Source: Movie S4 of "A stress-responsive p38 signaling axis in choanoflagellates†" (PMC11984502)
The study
The authors treat cultures of the choanoflagellate Salpingoeca rosetta, grown together with its prey bacterium Echinicola pacifica, with human kinase inhibitors and ask what kinases do in cell physiology. Inhibitors filmed in the companion movies are glesatinib and sorafenib, each at 10 µM.

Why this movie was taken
It is the vehicle control (DMSO, no inhibitor) for those movies. Living cells, no genetic change stated, are imaged by differential interference contrast with a 100× oil objective; there is no fluorescent marker, so grey levels are optical contrast only. Single panel, 55 frames, clock from 0 to 270 min (about 5 min per frame, inferred from the clock). Scale bar 5 µm. White arrowheads mark cells the authors want the viewer to follow.

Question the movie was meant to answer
How do cells look and behave over several hours in vehicle alone, as a baseline for the inhibitor-treated cells?

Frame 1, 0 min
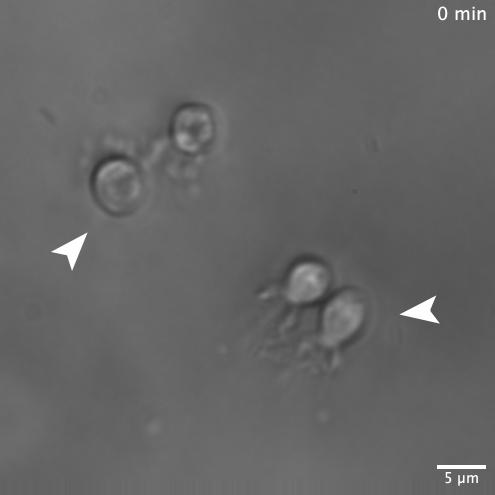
Each rounded body is a single *Salpingoeca rosetta* cell, a close unicellular relative of animals that feeds on bacteria. From work on this species, an apical flagellum drives water past a surrounding collar of actin-filled microvilli; bacteria caught on the collar are engulfed near its base and digested in food vacuoles. Well-fed cells grow and divide lengthwise, and daughters may separate or stay attached. Kinases relay signals by phosphorylating proteins, so inhibitors could disturb growth, division, adhesion or cell integrity. These cells receive only DMSO, setting the baseline for judging such effects.

At the start, four cells with smooth, intact outlines lie in two loose pairs, each body about 5–6 µm across. The lower two touch along their flanks and point faint streaks and granular clumps the same way, probably their collars with trapped prey bacteria or debris; flagella cannot be resolved with confidence. That shared orientation would suit recent sisters, although chance contact is possible. The upper two are separated by similar granular material. Internal texture suggests nuclei and vacuoles, but DIC alone cannot identify them. No cell shows a cleavage furrow, so none is visibly dividing; the larger marked cell of the upper pair may be further through its growth cycle.

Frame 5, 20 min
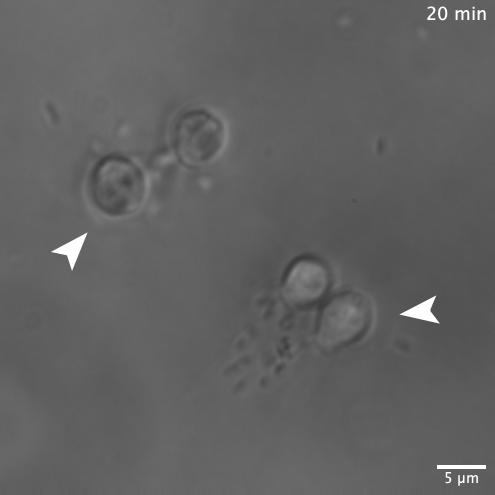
The cells stay alive-looking and attached in DMSO, and the lower pair probably keeps feeding. Their surrounding clumps now resolve into separate short rods, about 1–2 µm long, most likely *Echinicola* prey. These rods remain on the one side where both cells had pointed their streaks, while few lie elsewhere, as expected if flagellar currents draw bacteria against the collars. This strengthens the earlier collar reading, although neither flagellar beating nor engulfment is visible, and the bacteria could simply be stuck there.

The marked lower cell keeps its tapered end through 15 min, then looks broader and rounder at 20 min. Choanoflagellates are known to round up before dividing, but a shifted focal plane could produce the same outline, so this is only a hint. The focal shift also probably explains the darker, more granular interiors of the upper cells. No cell has furrowed, separated from its partner or burst.

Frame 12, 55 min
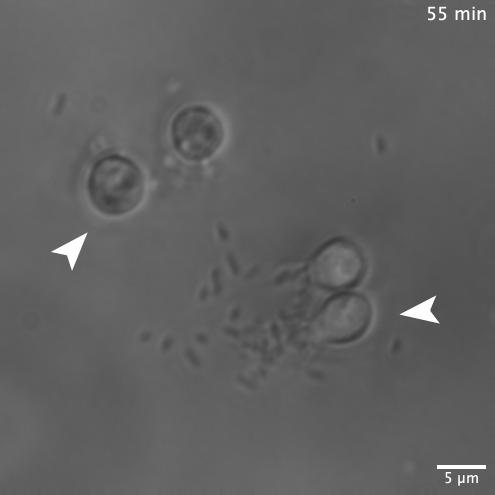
The lower pair probably keeps pumping water with its flagella: more rods now lie on the collar side, in a broader fan reaching roughly 15–20 µm from the cells. In attached *S. rosetta*, flagellar flow draws bacteria to the collar and also deposits many on the surface nearby (PMC4012994), so the outer rods are probably stranded prey, not captured prey. Bacterial growth, or rods coming into focus, could contribute. Fine streaks at the narrowed end of the unmarked cell, with rods beside them, fit a collar holding prey, but no rod can be followed into a cell.

The unmarked cell also pivots about 3–4 µm around its partner, mostly between 25 and 40 min, while staying in contact. Its narrow end swings with it, and the prey fan widens toward that side. Flagellar thrust against a flexible attachment could turn it this way, though drag or loose adhesion are alternatives.

The marked lower cell tapers again by 25–30 min, so its earlier rounding was probably a matter of focus or tilt, not preparation for division. The upper cells remain smooth and intact, and no cell furrows in DMSO.

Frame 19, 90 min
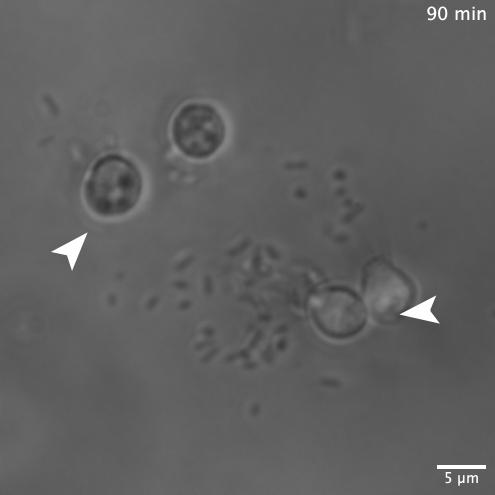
The unmarked lower cell swings about 60° around its partner between 80 and 85 min, moving about 5 µm relative to it while staying in contact. Its narrow end turns about a quarter turn and now points away from the old prey field. Hardly any rods lie directly ahead of it at 85 min, but about eight do by 90 min, in previously almost empty fluid. Rods gathering at the new heading strongly support a current made by that cell's own flagellum, which in attached cells of this species also deposits bacteria on nearby surfaces (PMC4012994). By 70 min the prey had also sorted into two clusters, one before each collar, as two separate currents would produce.

The older cluster largely persists after the turn, so those rods probably adhere to the surface or are held by the marked partner's current. The pair's contact is therefore flexible but durable; thrust or a passing disturbance could have triggered the swing. The upper cells show coarser vacuole-like texture, partly focus-dependent, but no furrow. Three other cells pass through at 60 min.

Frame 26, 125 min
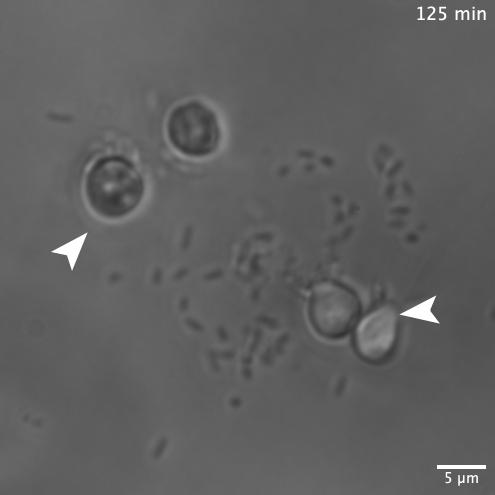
The cell that swung keeps its new heading and probably keeps feeding there. (The fixed arrowhead now sits beside this cell, so I call it the swung cell rather than "unmarked".) The rods ahead of it increase from fewer than ten to roughly twenty, strengthening the case for a self-generated current, although bacterial growth could add some. A faint line curves outward from its narrow end at 100–115 min, reaching 11 µm or more at 115; it changes curvature between frames and is probably the beating flagellum. Shorter edges at its base fit the collar, and dark rods recur there, but no engulfment is visible.

Meanwhile its body slides about 4–5 µm along its partner's flank, gradually and away from its collar. In swimming choanoflagellates the flagellum pushes water away from the body, so thrust against a yielding contact could do this. The partner's collar end also turns, toward the new prey field. The older cluster thins close to the partner while outlying rods stay put, as expected if they adhere to the surface.

The upper cells remain whole; fine fringes beside them may be tilted collars. No cell furrows in DMSO.

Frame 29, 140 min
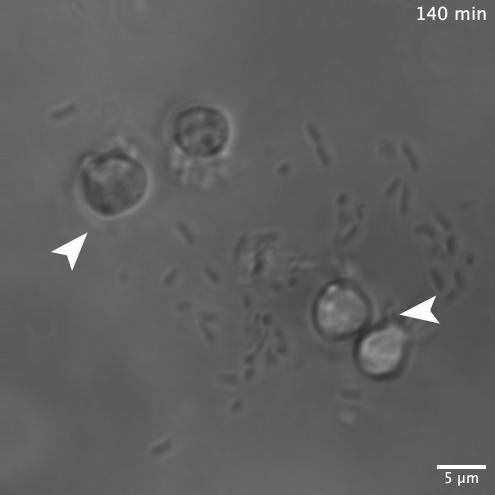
The lower pair probably keeps feeding, and the prey field again follows the swung cell's heading. As this cell slides roughly another 2 µm along its partner, its narrow end comes to point more outward, away from the partner. By 140 min about ten rods lie out in that direction, where few lay at 125 min, with faint collar-like lines between them and the cell. Rods drifting or shifting along the surface could contribute, but the match fits a current that turns with the flagellum. Many older rods stay near their places, as adhering cells would.

The partner's side projection, probably a collar edge seen obliquely, is lost from view by 135 min and its body looks rounder, more likely tilt than collar loss. The marked upper cell looks broader and slightly angular only at 140 min. That might be early reshaping before division, but focus could explain it. Granular material beside its neighbour becomes clearer, perhaps collar-bound debris. No cell furrows or bursts.

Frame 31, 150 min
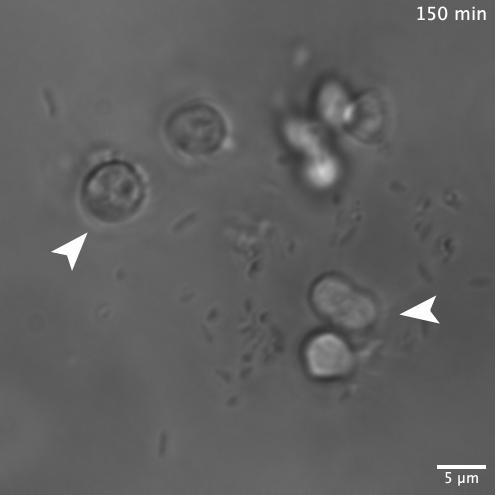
The marked lower cell is dividing, the first division seen in DMSO. It is round at 140 min and slightly oval, with an even-textured interior, at 145. By 150 min it is about 7 µm long and pinched into two similar lobes within one continuous outline. A contractile actomyosin ring probably drives the furrow, although DIC cannot show it. Cells do pass nearby at 150 min, but the shared outline and lobes smaller than the original cell argue against one having joined it. The rounding at 135-140 min, which I put down to tilt, now looks more like preparation for division.

The swung cell moves about 8 µm around its dividing partner by 145 min, then partly back. Two collar edges flank a thin line that curves outward for probably 20 µm at 145 min, with a stretch hidden by the arrowhead, the clearest view yet of its flagellum and support for thrust-driven turning. The upper cells remain intact; granular material beside the unmarked one has gone, perhaps swept away or out of focus.

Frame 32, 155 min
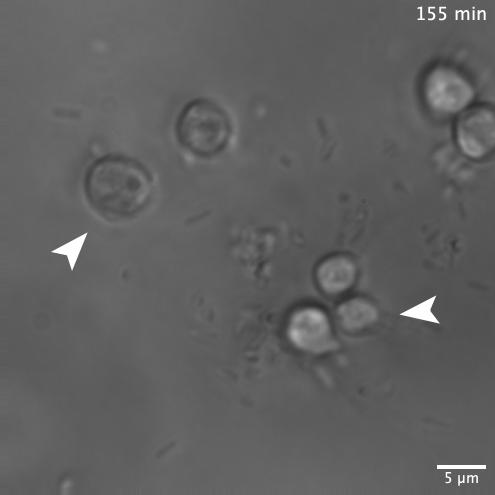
The marked lower cell has finished cleaving, so a DMSO-treated cell can go from a slightly oval body at 145 min to two daughters by 155 min. The pinched lobes of 150 min now have separate, complete outlines and similar sizes, each about 4 µm across, as expected when one cell's contents are shared out almost equally. This confirms the division reading over a chance encounter. The daughters' bodies still touch or nearly touch. In *S. rosetta*, sisters can stay joined by a fine cytoplasmic bridge, but DIC cannot show whether one persists here or they merely adhere. Neither daughter shows a clear collar or flagellum yet.

The swung cell shifts another 3 µm or so and now lies against one daughter, its tapered end and nearby streak still pointing outward, so the adhesion outlasts its partner's division. The marked upper cell looks slightly broader and oval but has no furrow. Two other cells now lie nearby, possibly some of the 150 min visitors.

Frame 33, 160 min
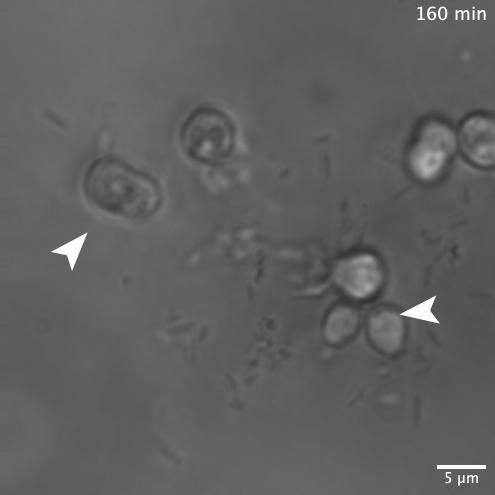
The marked upper cell is probably starting the second division seen in DMSO. Nearly round at 155 min, it is now about 8 µm long and 5 µm wide, with a shallow waist on one side. Elongation followed by furrowing also preceded the lower cell's split, but the two lobes here have not separated.

The lower trio has turned together, carrying the swung cell about 7-8 µm, and all three stay in contact or nearly so. The swung cell's collar now shows clearly as two flaring edges with granules, perhaps prey, between them, pointing over the older prey field; its flagellum probably helps turn the group. The two daughters have become slightly egg-shaped and a narrow gap separates their outlines, perhaps early re-polarisation and loosening, though a fine bridge could be missed.

Granular material reappears beside the unmarked upper cell, favouring focus or tilt over loss. One nearby visitor looks two-lobed, either dividing or two overlapping cells.

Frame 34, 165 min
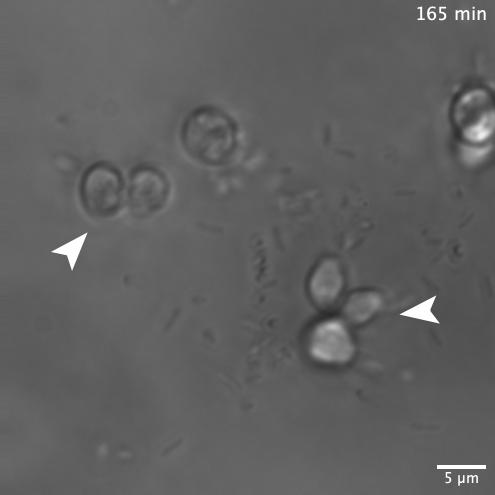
The marked upper cell has completed cleavage, confirming the second division in DMSO. The waisted body of 160 min is now two similar ovals, each about 4 by 5 µm, with complete outlines that meet or nearly meet at a narrow zone. It went from nearly round at 155 min to two daughters by 165, about as fast as the lower cell. A fine bridge cannot be resolved.

The lower trio has turned about half a revolution but remains joined, the swung cell (identified by its larger, brighter body) now on the opposite side of the daughters. Such a turn suggests flagellar thrust on a loosely anchored group. The daughters are more clearly egg-shaped, with broad ends facing the shared centre and narrower ends outward, so they are probably re-establishing apical-basal polarity. Faint lines beyond the smaller-looking daughter's outer end could be a new collar or flagellum. This outward arrangement resembles a small rosette, though one member is not a product of this division.

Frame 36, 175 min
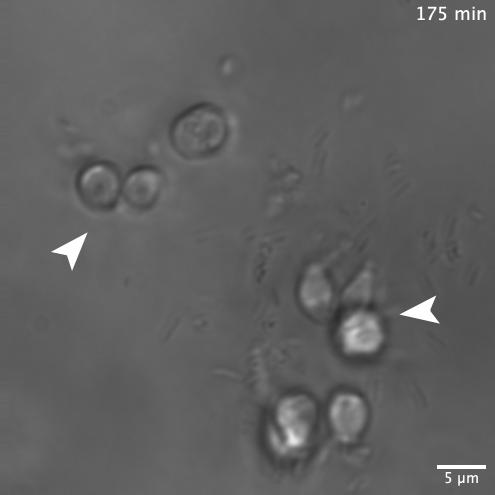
The lower daughters are re-polarising and probably rebuilding their feeding apparatus within about 20 minutes of cleavage. Egg-shaped at 165 and 170 min, by 175 min one is a flask with a distinct neck and the other a narrow cone. Faint paired streaks reach several micrometres beyond the flask's neck, as expected of a collar or flagellum regrowing at the apical pole, and the cone's tip continues into a similar streak. The cone has also swung so that both apices point toward the same scattered rods, although no feeding is visible.

The swung cell keeps contact with this daughter while moving about 3 µm. Its flared projections, seen side-on at 170 min, disappear by 175, more likely through rotation or tilt than collar loss.

The upper daughters still touch but look rounder, without clear necks, so they either polarise more slowly or are seen end-on. Their undivided neighbour shows no furrow. Another group arrives below, possibly the earlier visitors, suggesting swimming or drifting cells.

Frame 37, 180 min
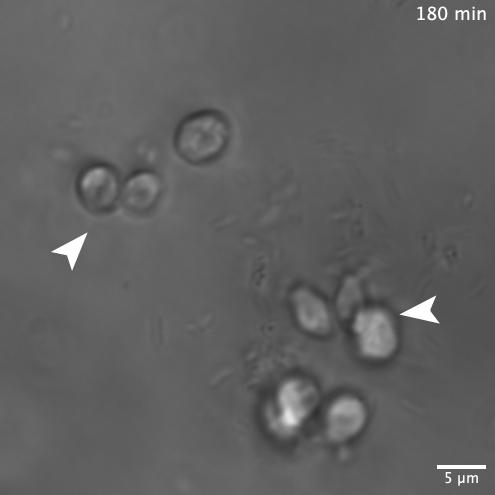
The lower daughters keep their polarised shapes while the trio rearranges, so they are probably jointed loosely by adhesion or an unseen bridge. The former flask shifts about 2 µm and tips away from its sister, and their apices now diverge instead of facing the same rods. Its apical streaks drop out of view, more likely through tilt or focus than collar loss. The sister, no longer half hidden by the swung cell, proves to be a slender spindle with a tapered base, so the "cone" of 175 min was partly overlap. Faint streaks beyond its apex persist, still fitting a regrowing collar or flagellum.

The swung cell moves about 1.5 µm and lengthens from roughly 4 to 5 µm, with a small shoulder beside this sister. Elongation preceded both earlier divisions, but rotation could also expose a longer profile, and no furrow is visible.

The upper daughters still touch and remain rounded. The cells that arrived below barely move, so they may have settled, with granules or prey beside one.

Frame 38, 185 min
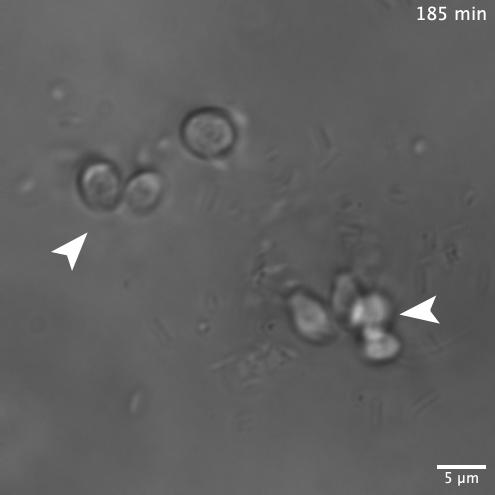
The swung cell is dividing, the third cell division in DMSO. Its 5-6 µm body of 180 min is now two similar lobes, each about 3.5-4 µm across, meeting at a deep notch that spans nearly the whole cell. Cleavage thus went from no visible furrow to almost complete within 5 min, and the lengthening at 180 was probably preparation for it. A visitor could have docked here instead, but both lobes are smaller than the original cell and occupy its place. Each lobe has a brighter bulge where they face the sister cell or each other, perhaps vacuoles or overlap; separation cannot be confirmed.

One new lobe still touches the spindle-shaped sister, so adhesion again outlasts division. The flask keeps its tapered apex toward nearby rods.

The visitors below have gone, so my suggestion that they had settled was wrong. Rods remain beside their former place, probably stuck to the surface. The upper daughters still touch, and their rounded neighbour remains unfurrowed.

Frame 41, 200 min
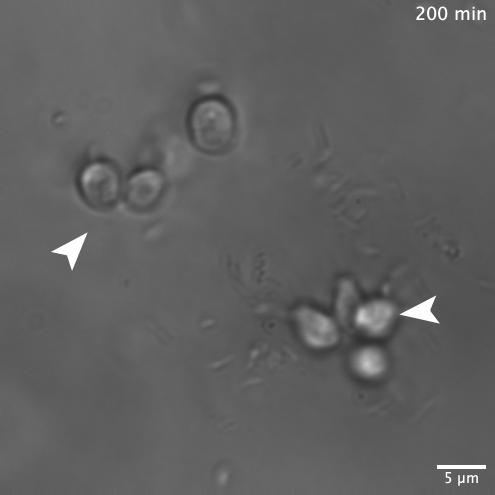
The swung cell completes cleavage, confirming the third division in DMSO: by 190 min its lobes have separate outlines, and by 200 min their centres lie about 4.5 µm apart, up from 3.5 µm at 185. The outer daughter rounds up but stays close, leaving a loose cluster of four from two divisions. Adhesion or a fine bridge could hold the sisters, but DIC cannot tell which. The inner daughter still abuts the spindle-shaped cell; a granule and faint streak beside its outer edge at 200 min might be an early collar or flagellum, or simply prey.

The older daughters stay polarised. The flask's apex bears faint streaks at 195-200 min, supporting collar regrowth and making tilt or focus the likelier cause of their earlier disappearance.

The undivided upper neighbour changes from nearly round to about 5 by 6 µm. Elongation preceded the earlier divisions, but tilt could explain it, and no furrow is visible. The daughters beside it remain paired and rounded.

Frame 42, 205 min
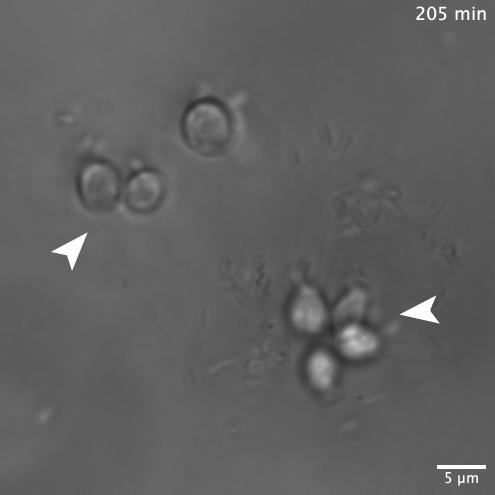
The lower four cells turn together by roughly 30-50°, so they behave as one mechanically linked group. The outer new daughter travels about 5 µm and its inner sister about 3 µm, yet their centres stay about 4.5 µm apart, and the older daughters' apices swing the same way. Uneven flagellar thrust probably drives the turn, though a passing current could too.

The outer daughter changes from round to egg-shaped, with its narrower end facing outward. That fits re-polarisation within about 20 minutes of cleavage, as in the older daughters, although tilt could contribute. The faint structure beside the inner daughter swings round with it, so it is more likely an attached collar, flagellum or held prey than a loose granule. The flask keeps a neck with short apical projections, supporting collar regrowth.

Short projections now appear on the upper daughters too, possibly collar edges. Their undivided neighbour looks rounder, weakening the elongation hint, and shows no furrow.

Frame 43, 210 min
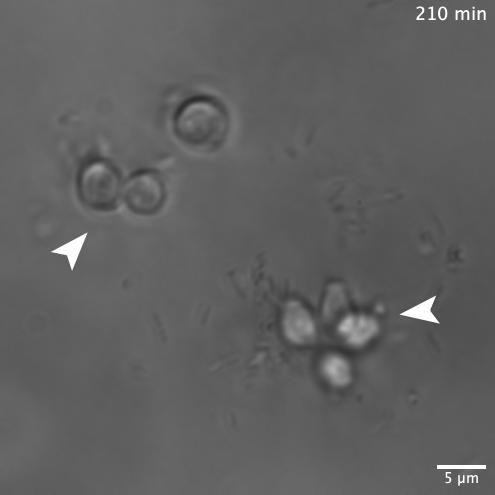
The lower four cells turn as one almost rigid group, but in the opposite direction to the turn just before, strengthening the case that they are mechanically joined. After swinging about 45° by 205 min, the group turns back about 28°: all four shift 1.3–1.7 µm around a nearly stationary shared centre, and the newest sisters keep their spacing. A reversal without net travel fits fluctuating flagellar thrust on a group tethered near its middle, or recoil of an elastic tether, better than steady one-way driving, although flow could still contribute. Adhesion, bridges or extracellular matrix could transmit the force, but DIC cannot tell them apart.

The granule beside the inner daughter turns through a similar angle, further supporting attachment. It now looks like a compact bead about 1 µm wide, so held prey or a tilted apical projection are both possible. The flask's neck is less distinct, but fine spikes remain at its apex, now turned toward nearby rods.

The upper daughters stay paired while their short projections shift, probably through tilt or beating. Their neighbour's projections also change sides, suggesting rotation, and it shows no furrow.

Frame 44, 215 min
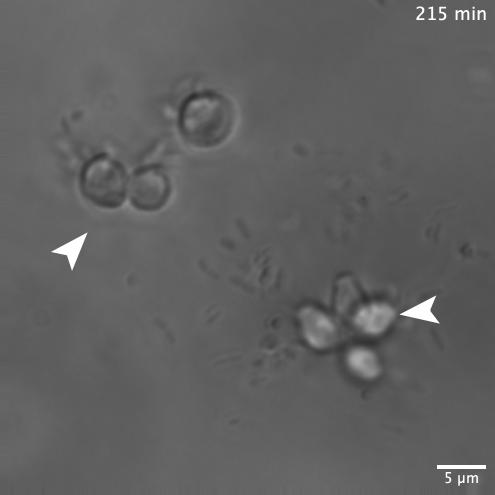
The lower four cells turn together again, about 15° within 5 min, and this time they also travel roughly 1.5 µm relative to the upper cells. Their spacing barely changes, so they still act as one mechanically linked body. The move carries the flask's apex away from its rods, and a flagellum pushing water outward from there would drive the group that way. Unbalanced thrust is therefore likely, though flow or slipping of a tether remains possible. The inner daughter's bead dims to a faint blur, but lies where the group's turn would carry it, further supporting attachment. A small dark streak beyond the outer daughter stays put instead, so it is probably a stuck rod, not a new flagellum.

The upper daughters now show clearer outward streaks about 2–3 µm long, strengthening the case for regrown collars some 50 min after cleavage. They remain paired, and their neighbour remains round and unfurrowed.

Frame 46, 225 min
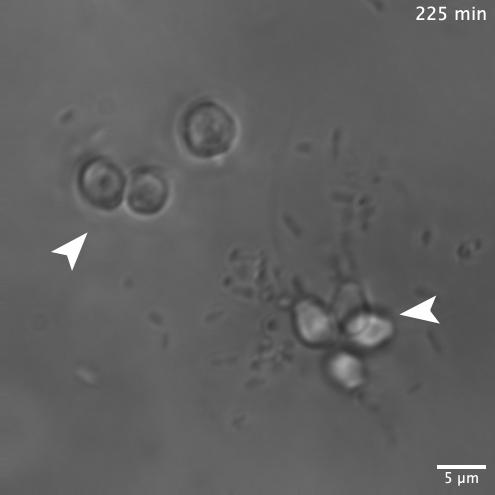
The lower cells are probably rebuilding, or bringing into view, their feeding apparatus while still moving as one group. A projection appears at the spindle cell's apex at 220 min. By 225 min two edges about 3 µm long flank the apex, with a faint line continuing toward the rods, the best evidence yet of a collar there and perhaps a flagellum. At 225 min a faint bowed line more than 10 µm long also rises from near the flask's apex, probably that daughter's flagellum some 70 min after its birth. The outer new daughter points outward, and a beaded streak runs about 6 µm beyond its tip; it could be a flagellum or a row of stuck rods, since one dark spot near the tip has stayed in place while the daughter moved.

All four cells turn about 15°, mostly after 220 min, with their spacing roughly kept. The turn reverses the previous two, so the group rocks back and forth, as fluctuating thrust against a tether could produce. A curved line inside the inner daughter probably marks a vacuole or overlap with the spindle's base; no furrow is evident.

The upper daughters stay paired while their streaks fade, more likely through tilt or focus than collar loss. One shows a dark central spot, possibly a nucleolus. Their neighbour shifts about 1 µm but remains round and unfurrowed.

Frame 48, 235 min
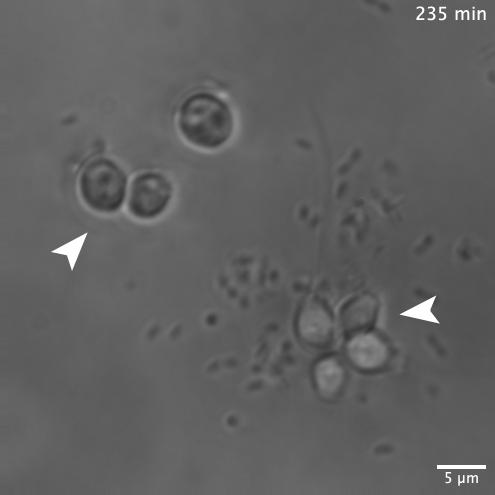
The former flask now shows a long flagellum about 80 min after its birth, the best evidence that a DMSO-treated daughter fully rebuilds its swimming and feeding apparatus. A fine line from its apex bows outward at 230 min and runs almost straight for roughly 19 µm at 235 min, as snapshots of a beating flagellum would. Rods flank its base, probably prey at the collar, though none is seen entering the cell.

The four linked cells turn together by about 20-25°, mostly after 230 min, and drift about 1 µm away from this flagellum, as expected if it pushes water outward. The turn exposes more of the spindle cell and removes the curved line in the inner daughter, favouring overlap over a vacuole. The outer daughter's streak is no longer visible at 235 min, so calling it a flagellum remains uncertain.

Short projections reappear on the upper pair at 230 min, then give way to faint arcs, probably tilted collars. Their neighbour shows no furrow.

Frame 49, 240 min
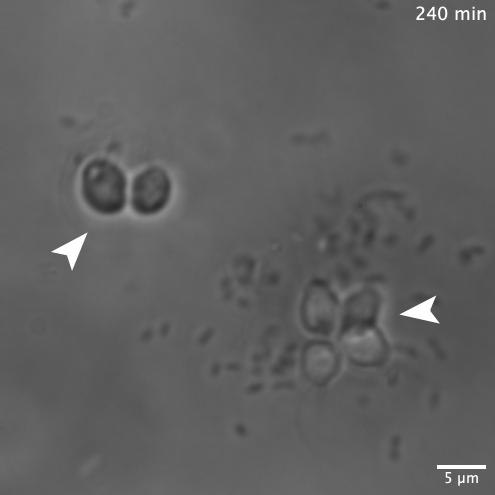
The undivided upper neighbour leaves its place between 235 and 240 min after nearly four hours there, probably by releasing its hold and swimming off. No debris or collapsed outline remains where it sat, so lysis is unlikely. The adjacent sister pair and a nearby rod barely move, which argues against a strong current sweeping the area. The departure itself falls between frames, so drift or lifting out of focus remains possible. The cell never furrowed while in view, so DMSO cultures are not dividing in step.

The upper sisters stay paired about 75 min after cleavage, turning only slightly.

The lower four cells turn together by about 12° and keep their spacing, again as one linked body. They also drift about 1 µm toward the flask's apex, opposite to what that cell's outward pumping alone would produce, so thrust from other members, flow or tether recoil must contribute. The flask's flagellum is no longer resolved, more likely through beating or focus than loss.

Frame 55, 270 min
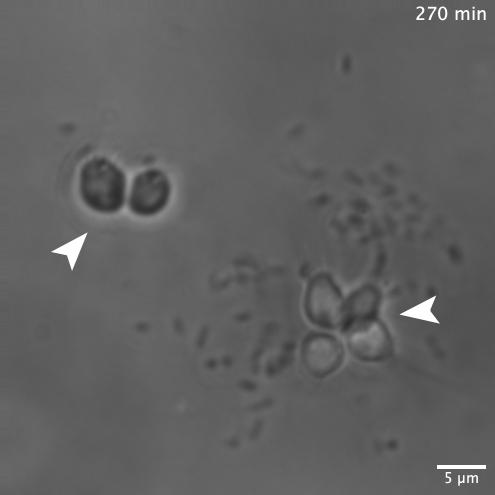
The four lower cells nearly stop turning and settle with their feeding ends facing outward. After turning about 12-50° between some earlier frames, they now rock slightly and end within about 1 µm of where they were. Balanced thrust from outward-pointing flagella could explain this, although firmer anchoring is equally possible.

Apical structures come and go around the group. The egg-shaped cell nearest the upper pair shows parallel, collar-like edges at 250-255 min, and the brightest cell holds a rod-like body at its outer tip at 255-260 min, with a faint line beyond it at 270, probably a flagellum. The patch of rods toward the upper pair loses members close to the cells, leaving a gap of several micrometres; capture, outward flow or rod movement could do this, and no engulfment is seen.

The upper sisters remain paired with short, shifting projections. No second-round furrow appears. Over 270 min in DMSO, three of the four original cells divided, one left, and none visibly burst.

